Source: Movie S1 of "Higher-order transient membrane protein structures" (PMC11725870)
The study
The authors ask how signalling proteins such as receptors, an ion channel and an enzyme are arranged in the plasma membrane. They mainly use HL-1 cells, an immortalised mouse line with atrial heart-muscle character, and image the proteins by electron and light microscopy.

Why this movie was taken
It is part of the basic description of how the HL-1 cells behave, made before their membranes were studied. Living HL-1 cells, described as confluent, are loaded with Fluo-8 AM, a calcium indicator dye (green, brighter when calcium inside the cell rises). This is the basal condition, with no drug; three companion movies show cells given isoproterenol, carbachol or adenosine. It is a single panel showing one field of cells. No clock, scale bar or label is visible in the first and last frames, and the frame interval and playback speed are not stated. The file has 1285 frames, but only about 420 are distinct, so many are repeats.

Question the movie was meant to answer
What does calcium inside untreated HL-1 cells do over time, and how do the cells in the field compare with one another?

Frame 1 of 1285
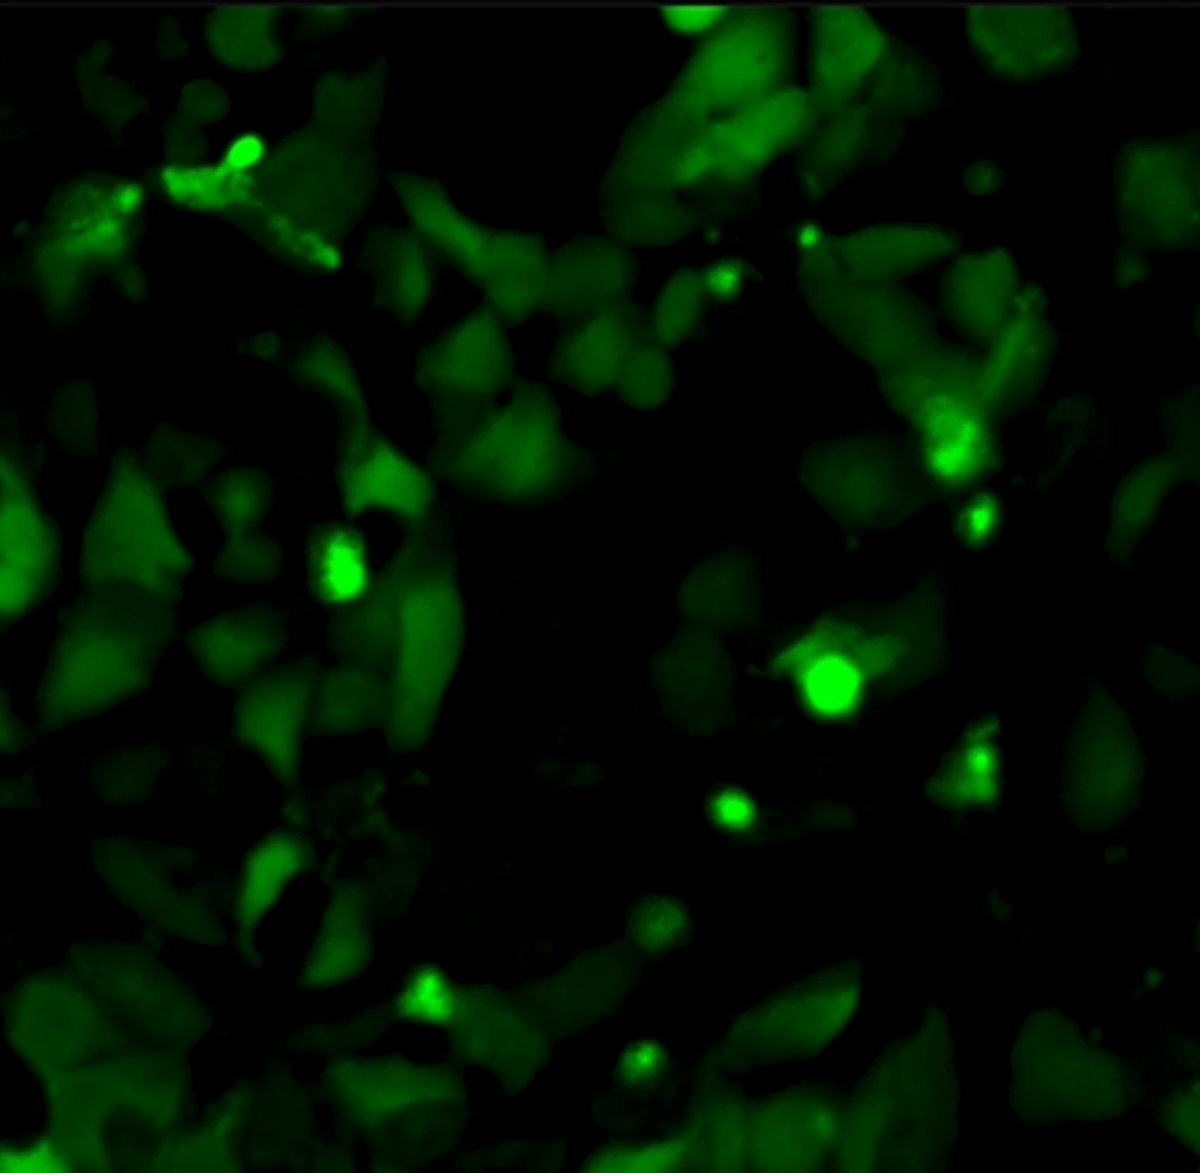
HL-1 cells keep much of the machinery of atrial muscle, and many fire spontaneously. In HL-1 and other cardiac cells, depolarisation opens L-type calcium channels, the entering calcium triggers ryanodine receptors to release more from the sarcoplasmic reticulum, and SERCA and the sodium-calcium exchanger then clear it. Gap junctions can pass excitation between touching cells. With no drug added, the movie asks how much of this cycle runs by itself, and whether neighbours fire together or each keeps its own rhythm.

At this moment most cells hold a low to moderate Fluo-8 signal spread evenly through the cell body, as expected of dye freed in the cytosol by esterases and of cells between transients. Neighbours in contact already differ in brightness, but Fluo-8 is not ratiometric, so one frame cannot separate higher calcium from more dye or a thicker cell. A few small, rounded cells are far brighter; they are probably calcium-overloaded or dying, though their thickness adds signal. Granular signal in two cells near the upper left may be dye trapped in organelles. The dark spaces could be bare substrate or poorly loaded cells, so the described confluence cannot be confirmed here. Only changes over time will reveal which cells are active.

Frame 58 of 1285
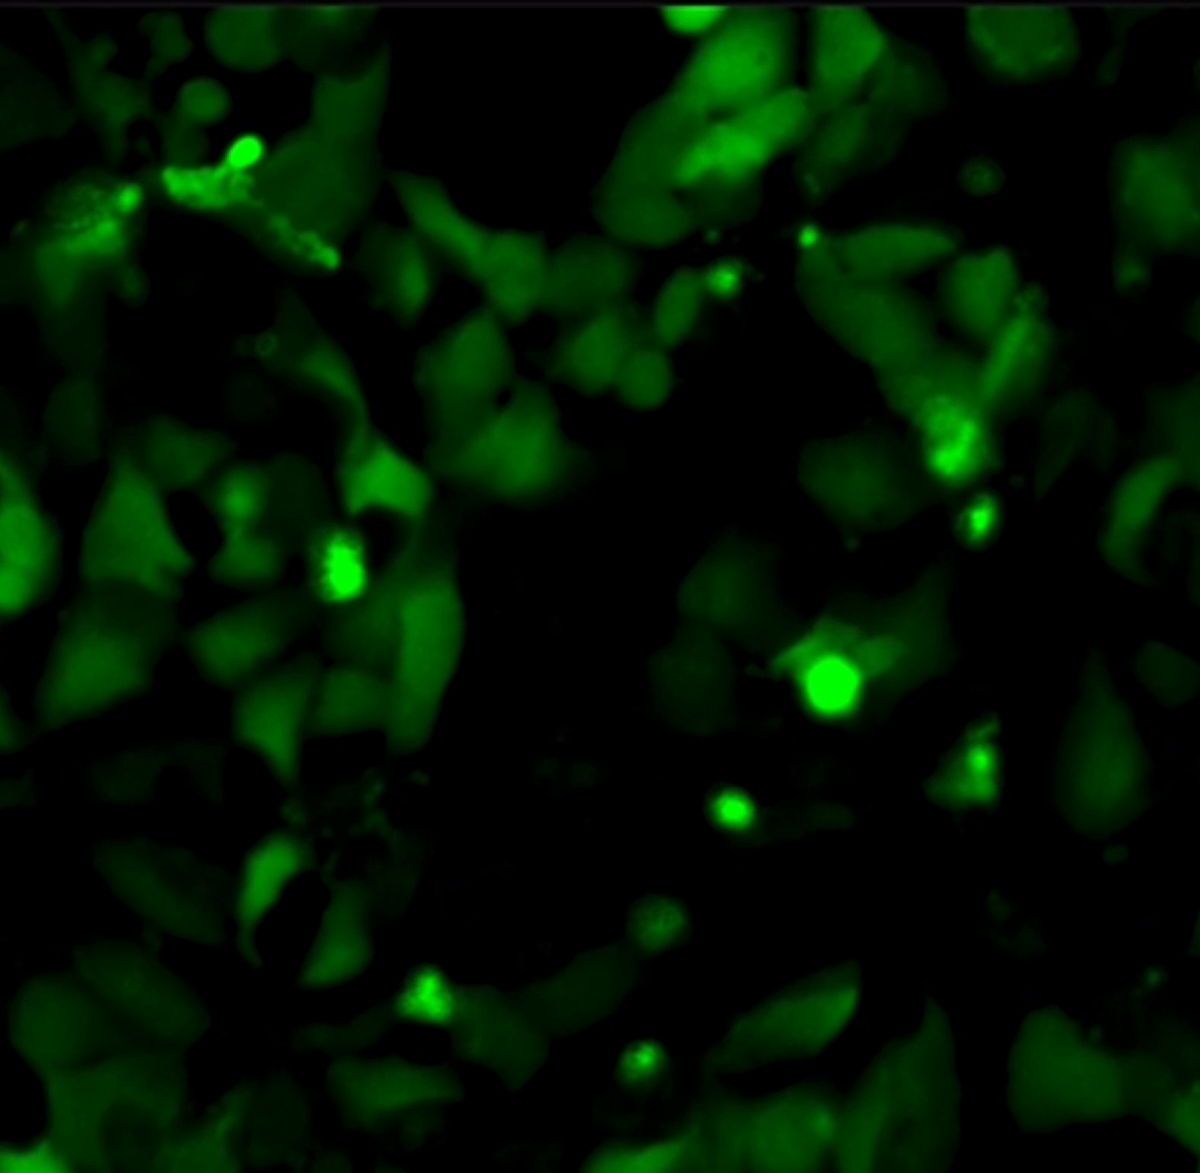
Calcium rises spontaneously across most of the HL-1 layer, in a staggered sequence. The crescent-shaped cell and its neighbours at the right edge brighten first, the upper central cells next, then a group at the left around the small paired cells, and last the upper-left corner, about 12 movie frames behind the right edge. The intermediate timing of the cells in between fits excitation passed through gap junctions, although independent pacemakers with fixed delays could give the same order.

The bottom-left cells do not join. They start relatively bright and fade throughout, so they had probably fired shortly before the movie began and were refractory. Because they fall while others rise, a lamp fluctuation cannot explain the rise.

Some left-hand cells brighten first as a rim around a dark centre and then fill in, probably because nuclear calcium lags behind cytosolic release, as in rat heart cells [PMC6373492]. The crescent-shaped cell has already lost about a third of its rise, while the later left-hand cells have lost less, so clearance by SERCA and the exchanger appears slower than release.

The brighter central cells rise by roughly 10 to 30%, a smaller relative change than in dim cells. Several spaces that looked empty hold cells with low resting Fluo-8 signal, so the layer is denser than it first seemed.

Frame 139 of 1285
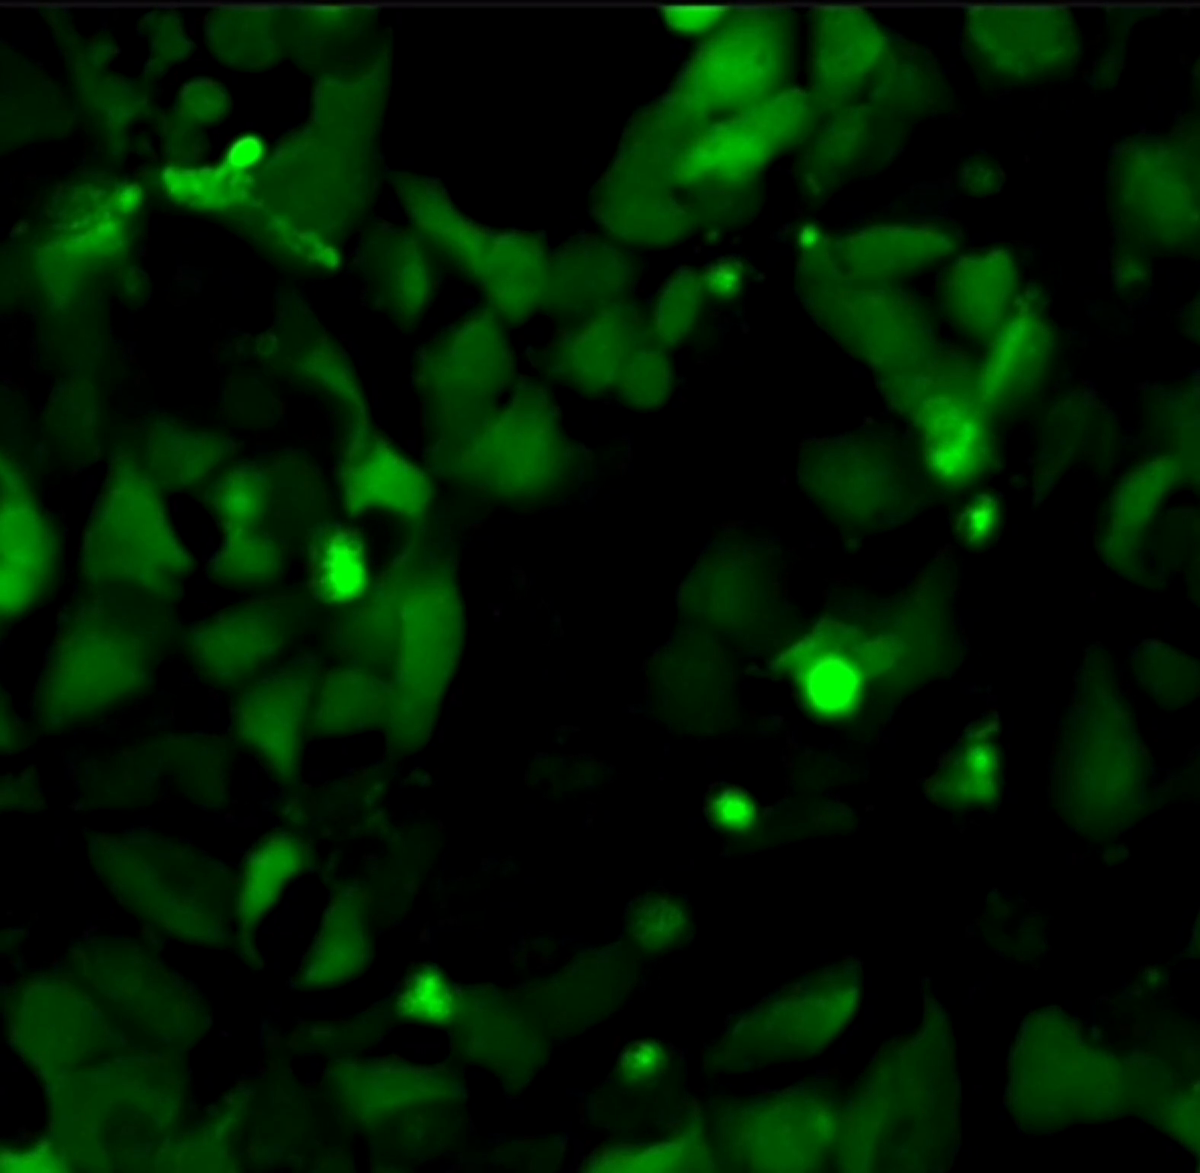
The responsive HL-1 cells finish clearing one calcium rise and then begin another, so calcium cycles without any drug. After the last note, the paired cells' neighbours at the left, the crescent-shaped cell's group at the right edge and the bottom-left cells dim gradually to a low baseline. They then brighten again abruptly and have only begun to fade. Such a fast rise and slower fall fits release through ryanodine receptors followed by SERCA and exchanger clearance, though release was not tested here.

The right edge leads again, and the upper-left corner follows about 12 movie frames later, much as in the first rise. The bottom-left cells, silent in the first rise, now join the sequence. A repeated order favours shared excitation, probably through gap junctions and faint cells bridging the gaps, although similar independent rhythms remain possible.

The clearest responders have low resting Fluo-8 signal, and several very dim cells appear only during the rise. The brighter central cells also rise, by about 10 to 25%, so they take part too. The brightest compact cells change by only a few per cent or not at all; the very brightest reaches the top of the display range, which would hide a transient.

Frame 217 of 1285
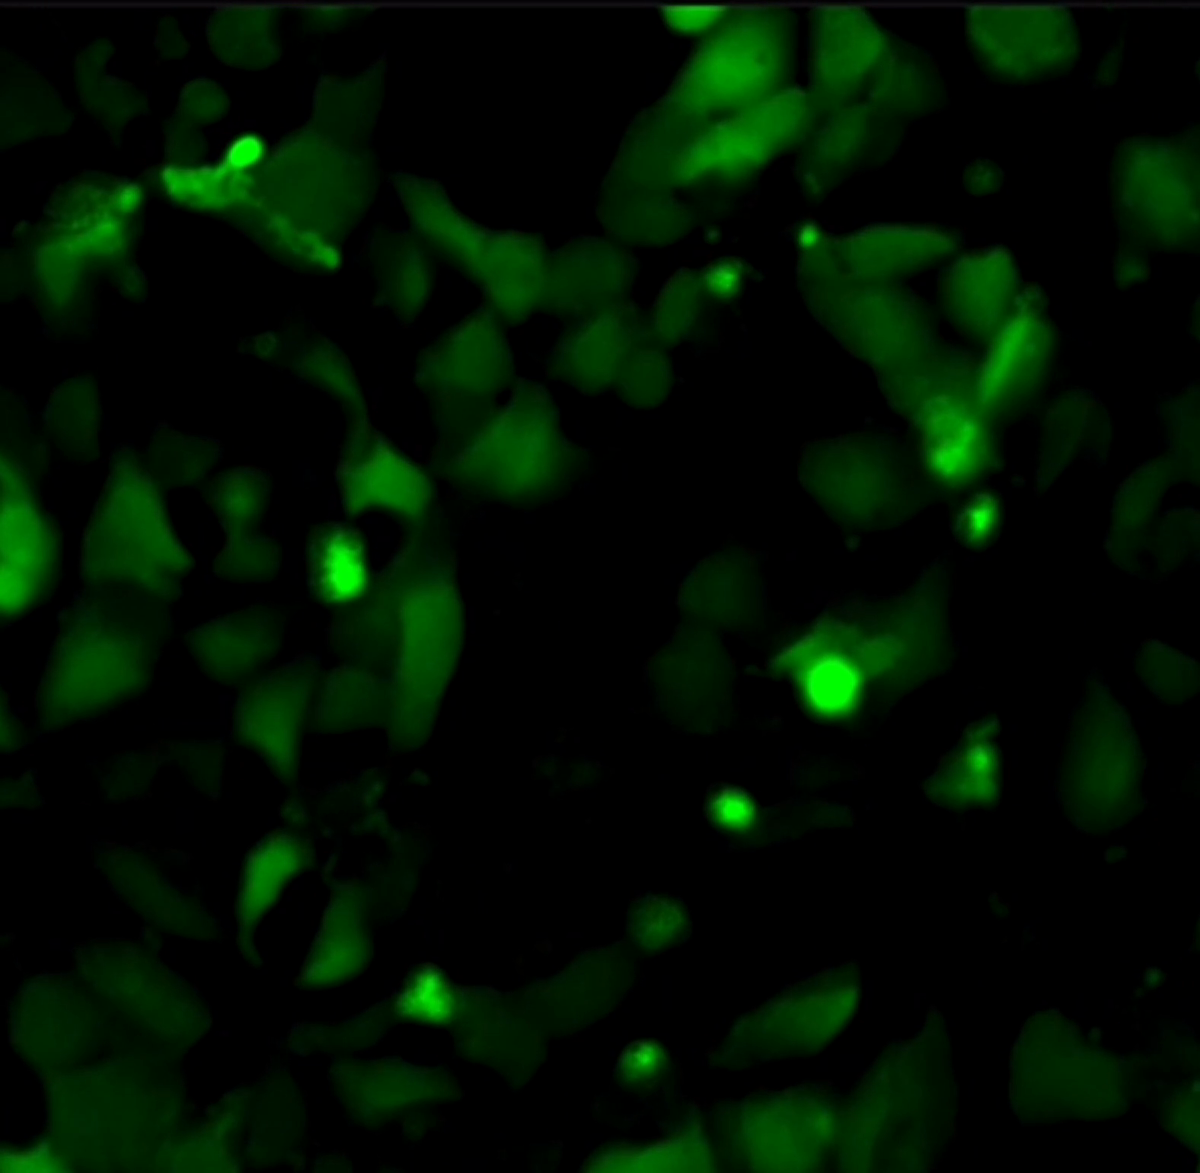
The responsive HL-1 cells spend this whole interval clearing calcium, and none visibly fires again. Fluo-8 signal falls gradually in the crescent-shaped cell and its neighbours, the large upper-left cell beside the granular one, the cells around the left-hand pair and the bottom-left cells. Very dim cells fade back into the dark gaps.

The groups decline together, so they share a recovery phase as well as a closely timed rise. This fits coupling, but cells with similar pumps that started together would also decay in parallel. In rat heart muscle, SERCA removes around 90% of the calcium and the sodium-calcium exchanger and membrane pump remove the rest [PMC4509554]; that division is untested here. Fluo-8 itself binds calcium and may prolong the fall.

The brighter central cells fall with the others, by roughly a tenth to a fifth, after their modest rise. Bleaching cannot be the main cause in the dim responders, which lose half or more of their signal after an abrupt jump and merely return towards the level they had before it. Slow bleaching or dye loss could still add to the fall in the bright cells.

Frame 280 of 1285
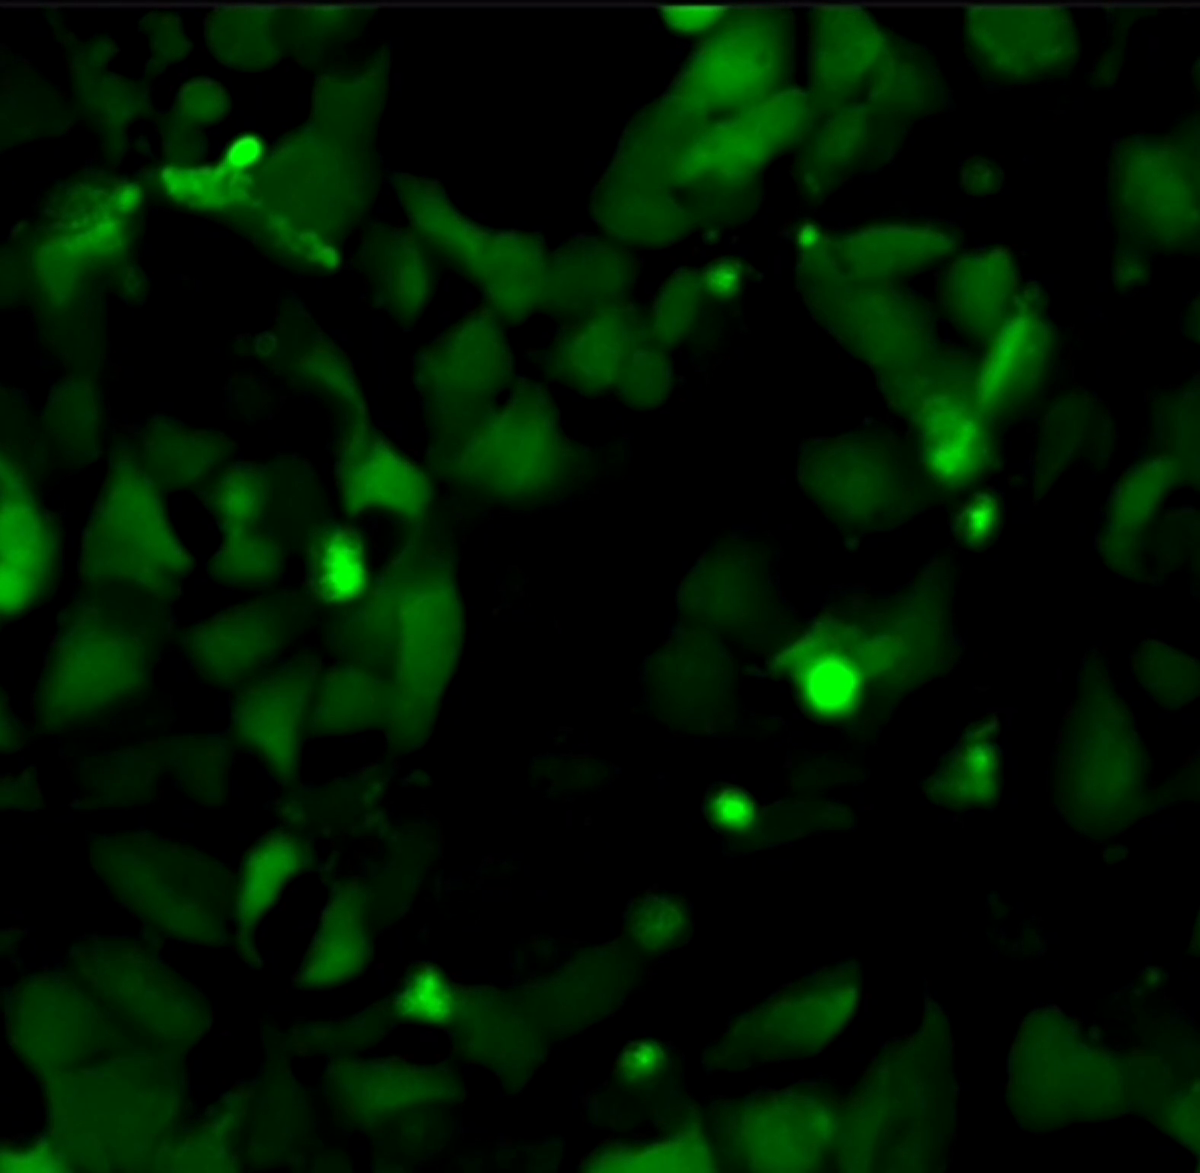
The HL-1 cells stay in recovery early in this interval, then fire a third spontaneous calcium rise, so this is a repeating cycle. The crescent-shaped cell's group at the right edge jumps first; the cells around the left-hand pair and the bottom-left cells follow some 6 to 9 movie frames later. The upper-left corner cells and the upward arm of the large cell beside the granular one come last. The right edge also led, and the upper left trailed, in both earlier rises. This repeated order favours excitation spreading through gap junctions over independent rhythms, though stable pacemakers with fixed delays could mimic it.

A faint cell beside the pair again brightens as a rim before its centre fills, supporting a lag in nuclear calcium. The crescent-shaped cell has already begun to dim, while many others remain raised, mainly because it fired earlier.

A low-signal cell at the edge of the upper central cluster fires close behind the right edge, and the bright central cells show a modest rise later with the left. Cells with strong and weak signal changes can thus be neighbours. The very brightest cell shows no change, but it reaches the top of the display range, which would hide one.

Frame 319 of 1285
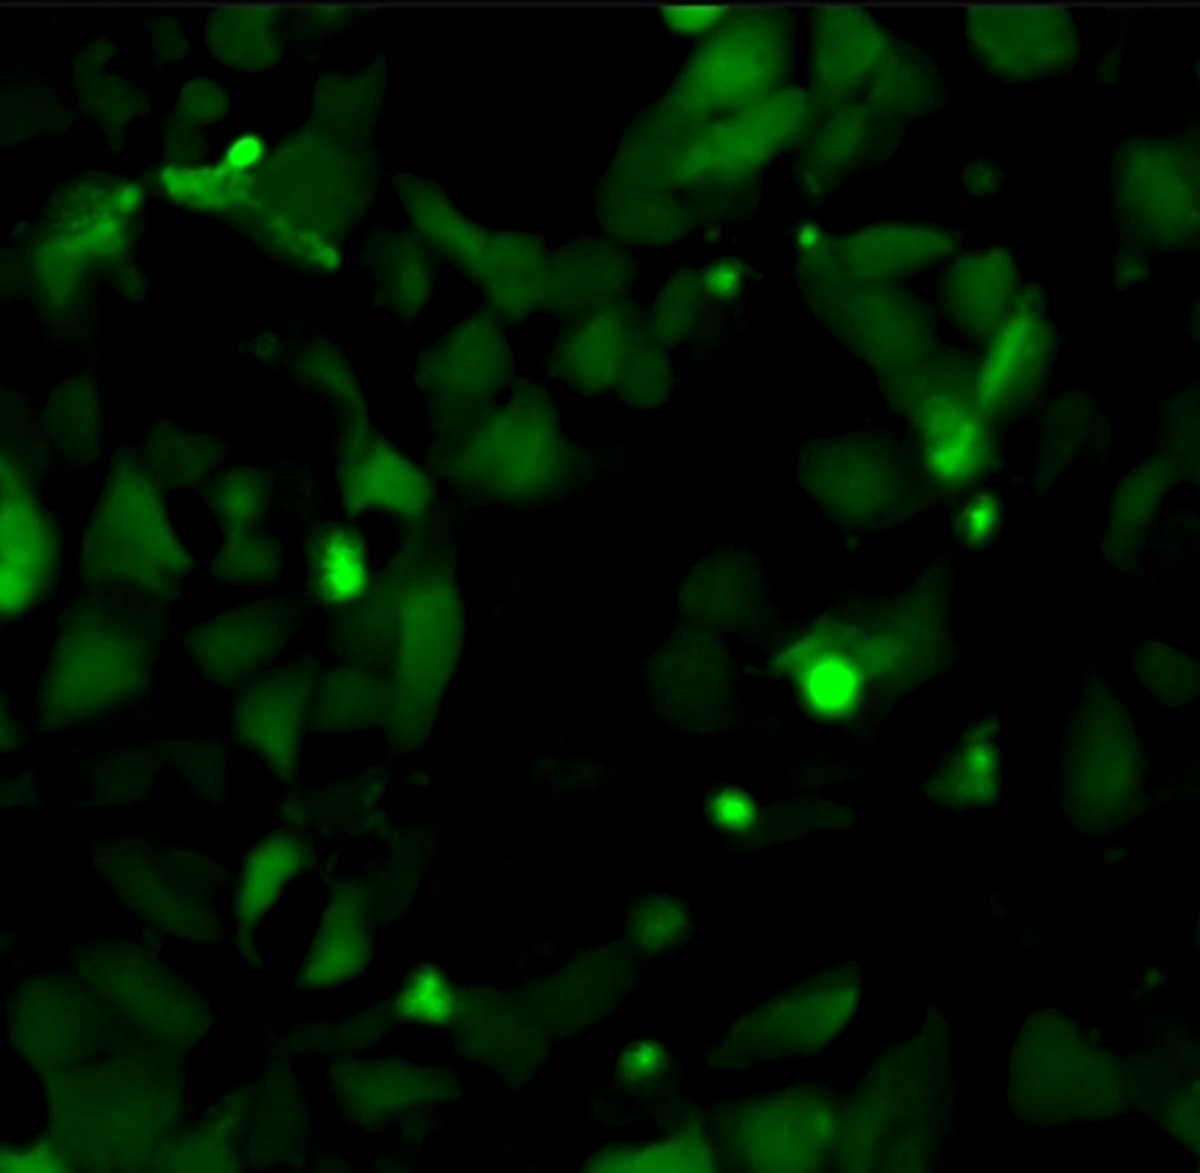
The HL-1 cells spend this interval clearing the third calcium rise, and none visibly fires again. Fluo-8 signal falls smoothly in the crescent-shaped cell's group, around the left-hand pair, in the bottom-left cells and in the low-signal cell at the edge of the upper central cluster. The faint cell beside the pair sinks almost into the dark again.

The upper-left corner cells, which fired late, also dim substantially, so their delay is short compared with the recovery. This explains why the groups seem to decline together, and it means shared decay alone says little about coupling. SERCA is probably refilling the sarcoplasmic reticulum during this phase, preparing the next release, but store calcium is not measured here.

Some responders look slimmer as they dim, probably because their thin margins drop below visibility rather than because they contract. The brighter central and upper central cells fall as well, by up to a tenth. The upper central cells had barely risen beforehand, so bleaching, dye loss or a falling resting calcium probably lowers their signal alongside any transient.

